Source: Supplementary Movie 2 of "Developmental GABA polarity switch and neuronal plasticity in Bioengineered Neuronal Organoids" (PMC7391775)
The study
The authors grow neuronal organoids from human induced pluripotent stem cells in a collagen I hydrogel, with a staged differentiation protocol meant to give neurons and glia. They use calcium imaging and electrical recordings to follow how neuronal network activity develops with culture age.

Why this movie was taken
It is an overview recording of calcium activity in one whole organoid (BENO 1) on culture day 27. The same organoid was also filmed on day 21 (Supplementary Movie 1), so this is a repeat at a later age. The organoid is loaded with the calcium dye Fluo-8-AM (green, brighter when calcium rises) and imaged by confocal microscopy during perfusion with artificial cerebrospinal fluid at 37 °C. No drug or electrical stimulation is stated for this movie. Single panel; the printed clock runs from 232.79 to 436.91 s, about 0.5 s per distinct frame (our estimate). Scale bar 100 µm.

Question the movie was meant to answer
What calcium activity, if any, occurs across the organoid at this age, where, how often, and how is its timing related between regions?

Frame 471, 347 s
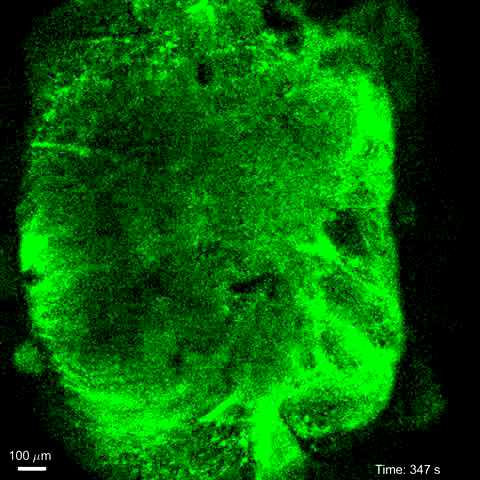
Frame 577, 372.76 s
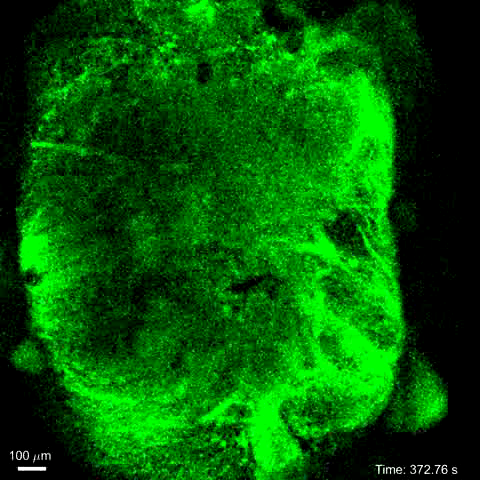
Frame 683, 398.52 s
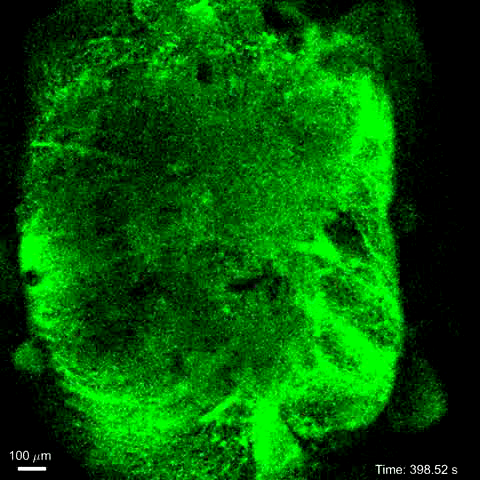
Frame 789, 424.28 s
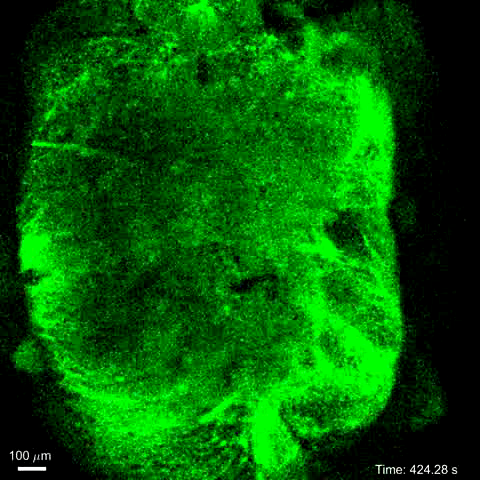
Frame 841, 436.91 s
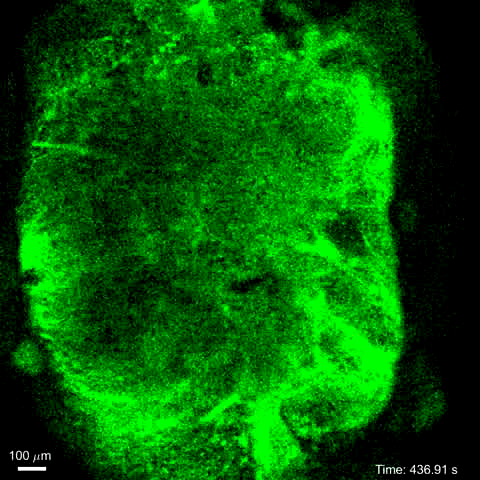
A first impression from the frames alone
A satellite lobe fires a pair of transients that its main organoid ignores. The frames show the lobe dim through both main bursts. It then brightens sharply at about 371.3 s and 387.3 s, with slow decays, and thin fibres beside the large gap brighten with it. Neither main end responds. Fixed anatomy and a repeated sharp-rise, slow-fall course argue for calcium rather than focus drift. Inference: a small, locally synchronous neuron group has long processes reaching the main tissue without effective drive, either because synapses there are absent or silent or because the target is subthreshold. A pair 16 s apart, then silence to the end, also differs from the main network's 47.6 s interval by the clock. The background does not mention such a semi-detached unit.

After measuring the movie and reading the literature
A side clump of neurons fires alone
A small clump of tissue beside a lab-grown neuronal organoid flashed twice, together with fine fibres over the main tissue, while both ends of the organoid stayed quiet; the original paper already plots these flashes and elsewhere calls such local flashes regional events.

The lobe's origin, its fibres' direction and any synapses are untested and cannot be tested from these files. What follows concerns one lobe in one organoid.

The observation holds. The lobe stays near 28 counts through both main bursts, then jumps to about 115 at 371.3 s and again at 387.3 s, its only two events. The decays, 8.3 and 6.5 s, resemble the main bursts'. Drift is at most 0.15 px and no lobe pixel saturates.

The fibres act with the lobe. In 2 of 2 lobe events they brighten by 35 and 19 counts beyond their flanks, the second being independent of how the mask was drawn. In 2 of 2 main bursts they gain only about 1 count beyond their flanks, within noise. They do rise in raw counts then, but so does the tissue around them.

The main top, bottom strand and centre do not respond in 2 of 2 lobe events, though the strand is half saturated. One measurement limits the claim. A streak where the fibres end rises by 5 and 10 counts, above the largest quiet-period step of 3.7. It may be fibre tips, which the source figure draws to about there, or a little recruited tissue. So the main ends and centre ignore the lobe; it is not shown that all main tissue does. Fibres light after the lobe by up to a frame, which row-by-row scanning can explain, so direction is unknown.

The first reader's mechanism, fibres reaching target tissue without effective drive, is therefore only partly supported. Absence of recruitment at the main ends is seen. Contact and synaptic failure are not.

It is not new. Fig. 4b of the source paper gives this lobe and its fibre tree their own colour and a late pair of transients missing from the main traces. Scaled to the main bursts, it predicts 115.3 s and 15.9 s; the movie gives 115.3 and 16.0 s. The caption's d35 disagrees with the movie's d27. In Supplementary Fig. 6c, apparently the same organoid, the lobe position fires once with no counterpart in the two main regions, and the first two stimulated main events leave it flat. The legend calls these 'only spontaneous regional GDPs'.

Neither of 2 other movies repeats the lobe. Bursts held within one of two connected compartments are known in rat cultures, and axon-linked human organoids gain synchrony over weeks. What remains is a small measurement about the fibres.

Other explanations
1. Focus or motion artefact: about 1%. Drift at most 0.15 px, two sharp rises with exponential decays, surroundings unchanged.
2. Fibre signal is scattered light from the lobe: about 2%. Thin separate lines far from the lobe gain 19-35 counts more than their flanks.
3. Lobe fibres contact main tissue but synapses are absent, silent or subthreshold (first reader's version): about 20%, untested. The fibres may only cross in the optical section. The fibre-end rise would, if it is tissue, count against a complete failure of drive.
4. Local recruitment of a small main-tissue patch at the fibre ends: about 20%. For: the streak exceeds the null in 2 of 2 events. Against: its shape and place also fit fibre tips.
5. Glial or other non-spiking wave: about 7%. Kinetics like the main bursts and co-active long fibres favour neurons.
6. Fibres belong to main-tissue neurons projecting to the lobe: about 10%. No fibre excess in 2 of 2 main bursts speaks against it.
Rivals 3, 4 and 6 are versions of the connection and can hold alongside the best explanation.

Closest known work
PMC7391775 (source; passages and figures opened): plots the same event in Fig. 4b and names regional GDPs in Supplementary Fig. 6c. Left as new: only the measurement that the fibres follow the lobe (2 of 2) with no excess in main bursts (2 of 2), plus the unresolved small fibre-end rise.
PMC4175468 (passages read): connected hippocampal compartments with bursts mostly staying in one. Differs: rat, 2D, engineered, electrical.
PMC11006899 (passages read): human cerebral organoids uncorrelated before an axon bundle links them, then increasingly synchronous. Differs: engineered, electrical; there the bundle comes with coupling.
PMC6783273 (search summary only): modular bursting in 2D culture.

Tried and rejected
Conduction from lobe to fibres: not claimable. In event 1 the fibres have reached about 0 of their step in the first frame and lobe rows 0.15-0.69, mostly increasing downward; in event 2 fibres above row 250 are at about 0 and below it at about 0.45. Top-to-bottom scanning of a sudden onset fits, but scan direction is assumed, so a slow spread is not excluded. Lobe response hidden in main bursts: none in 2 of 2. Rise beside the lobe: +2.1 and +0.4, inside the null; an earlier box touching the lobe gave about +2. Spot at x 275-295, y 280-300: not repeated, set aside. My first statement that main tissue shows no response at all was too wide and has been narrowed.

